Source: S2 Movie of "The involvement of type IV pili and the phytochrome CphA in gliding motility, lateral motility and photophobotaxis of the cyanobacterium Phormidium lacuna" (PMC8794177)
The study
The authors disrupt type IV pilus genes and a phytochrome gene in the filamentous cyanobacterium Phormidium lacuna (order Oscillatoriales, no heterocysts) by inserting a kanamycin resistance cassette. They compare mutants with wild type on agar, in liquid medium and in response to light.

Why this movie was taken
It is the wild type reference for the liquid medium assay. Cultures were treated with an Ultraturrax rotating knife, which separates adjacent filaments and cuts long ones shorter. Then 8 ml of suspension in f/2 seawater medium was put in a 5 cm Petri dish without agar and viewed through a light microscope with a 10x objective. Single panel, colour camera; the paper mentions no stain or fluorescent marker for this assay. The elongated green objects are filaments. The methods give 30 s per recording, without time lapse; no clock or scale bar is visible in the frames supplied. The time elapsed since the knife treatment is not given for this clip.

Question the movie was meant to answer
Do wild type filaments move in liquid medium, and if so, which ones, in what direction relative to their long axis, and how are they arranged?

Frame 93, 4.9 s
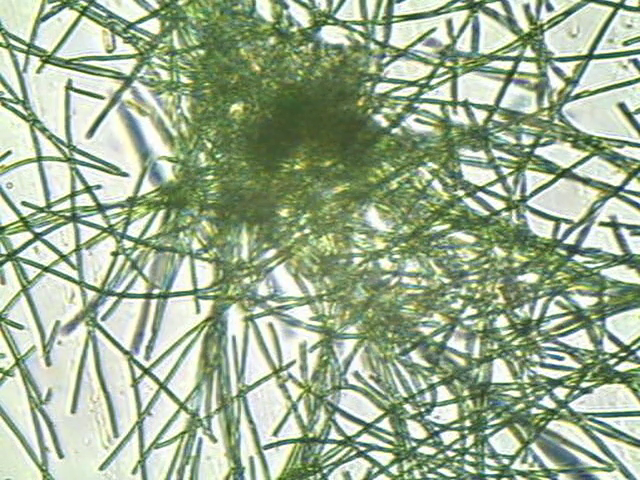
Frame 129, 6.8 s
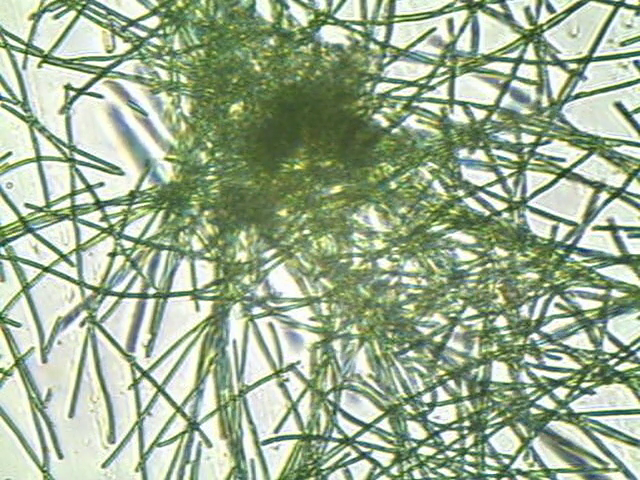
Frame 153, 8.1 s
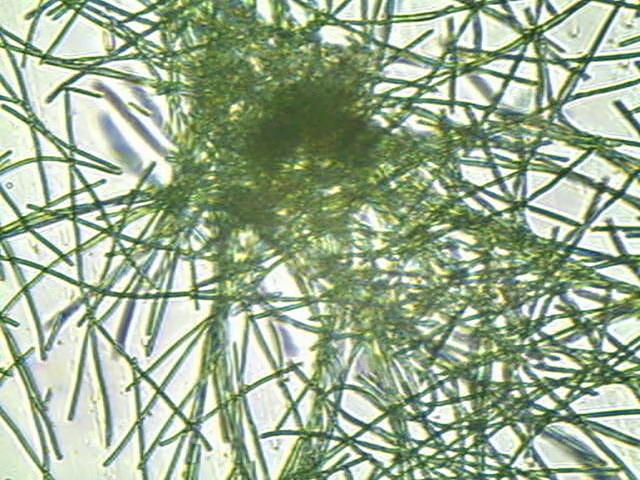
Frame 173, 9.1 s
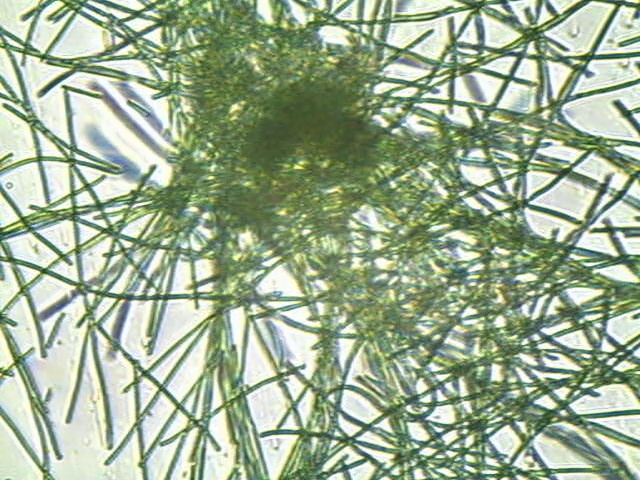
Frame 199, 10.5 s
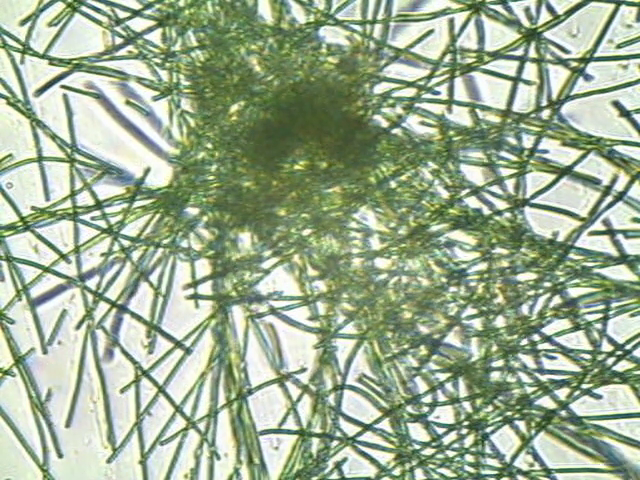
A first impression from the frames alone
Arms may precess on cones, as expected if bent filaments rotate about their long axes while held at the base. Seen: the outer large arm swings outward until about 12 s, then comes back and crosses its partner by about 25 s. On the way out, around 6-8 s, it has a bright centre and wide halo. On the way back, around 19-23 s, it looks dark. Opposite contrast at similar lateral positions hints that it returned on the other side of the focal plane, tracing a loop rather than a flat to-and-fro path. Known: several Oscillatoria and Phormidium species rotate about the long axis during gliding, and a bent arm held at its base would then sweep a cone. Inference: some swings assigned to passive drift could be readouts of axial rotation by the gliding motor. Different bend and speed would give each arm its own period and phase, which could look like staggered reversals. Less than two cycles are visible, and slow local flow remains equally plausible.

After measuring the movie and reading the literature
Darkening arm probably shows two filaments overlapping
In one swinging arm of a cyanobacterial clump, the change from pale to dark probably comes mostly from two filaments merging and separating, so it is not good evidence that a bent filament rotates and sweeps a cone.

The tests that would settle this are missing: there is no focus calibration, no tracer and no killed aggregate, and I did not test whether the absorbance of two separate strands adds up to that of the merged rod. What follows concerns one outer arm and its one inner neighbour.

In liquid, cut Phormidium lacuna filaments gather into a bush whose free arms swing sideways. The first reader saw one arm go out pale and come back dark, and proposed that it passed on opposite sides of focus, as a bent filament rotating about its axis would.

The difference is real. At the same angle the arm is 82-89 grey levels below background going out and 154-166 coming back, without a field shift. But no bright core exists: the arm is darker than background throughout. Mean core colour keeps its sign, although colour is noisy and its comparison with cphA crosses recordings.

Identity is the main problem. The 'arm' contains at least two filaments. They lie apart at frame 1, form one rod by frames 10-20, show two tips at frames 320-370, merge again, and separate from about frame 475, leaving a pale strand. Overlap is therefore the simplest account of the dark phase, but it is inferred. Against it, the tracked arm is already dark at frame 1, the separate long tip looks dark at frames 355-370, the second strand is unresolved at 6-9 s, and the late pale values lie near a crossing. Tilt out of the plane also contributes: the visible tip distance falls from about 120 to 92 pixels by eye.

A simple loop does not fit well either. The first inward pass pales to 82-111 at 126-128 degrees. The inner arm reverses repeatedly with similar contrast at 134-142 degrees, with a larger difference at 126 degrees that rests on two frames. Two chwA arms drift irregularly; depth was not tested there.

What drives the swing is not tested here. Uniform flow is unlikely, because the two arms move together early (r = 0.86) and oppositely later (r = -0.94), but a local eddy remains possible. The pilT field is nearly still, in line with the pilus dependence the paper reports. Fig 3, the figure for this assay, shows the same displacement without depth.

The nearest paper is the source itself. Axial rotation is established for gliding Lyngbya, but the paper describes only small random rotations in a fully hydrated setting. Precession of one strand is not excluded; nothing here specifically indicates it.

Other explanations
(1) Depth change of the bundle, through rocking of the core or pulling by neighbours, without axial rotation, as the main cause. For: foreshortening; early co-motion of both arms, r = 0.86; the dark single tip. Against: pale/dark changes accompany separation and merging. About 25% as main cause, more as a contributor.
(2) Conical precession from axial rotation. For: two dark inward passes and one pale outward pass, likely tilt. Against: at least two strands; no closed path of one identified filament; inner arm reverses with mostly similar contrast; first inward pass also pales. About 7%.
(3) Uniform passive flow as the sole cause of the swing. For: early co-motion. Against: antiphase at 17.5-24 s, r = -0.94. A local eddy is not excluded; no tracer or killed aggregate is available. About 5%.
(4) Opposite sides of the focal plane. Against: no inverted contrast, no colour sign switch on average. Colour is noisy and calibrated only against another movie. About 5%.
(5) Compression or whole-field focus change. Against: static filaments keep position and sharpness. Under 3%.

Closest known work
PMC8794177 (opened): nearest paper, same clip; swinging is already reported. Left as new: only the measured pale/dark difference and the two-strand composition of one arm, a technical point.
PMC12956854 (passages opened): clockwise axial rotation and bending of gliding Lyngbya lagerheimii. Differs: surface gliding; in a fully hydrated volume it reports only small random rotations without fixed handedness.
PMC11178357 (passages opened): self-buckling of gliding filaments, assumed planar, helical force components neglected. Differs: no free arms in liquid.
PMC13383048 (searched within): 'lateral' appears only in a reference.
PMC4561352, PMC11499643, PMC12056559, PMC4686982: not opened, search openings only.

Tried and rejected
Matched-angle hysteresis looked like support for a loop until close views showed strands merging and splitting. Tracking of the outer arm is unreliable where it crosses other filaments (jumps near 3, 21 and 27 s), so only 126-138 deg was compared. Colour as a signed focus gauge was compared with cphA in a different recording and is weak support only. The a check profile of the inner arm missed its centre and was not used. Not possible here: z-stack calibration, tracer beads, killed aggregates. Not run: additive absorbance of the two strands; depth against angle in the other movies.

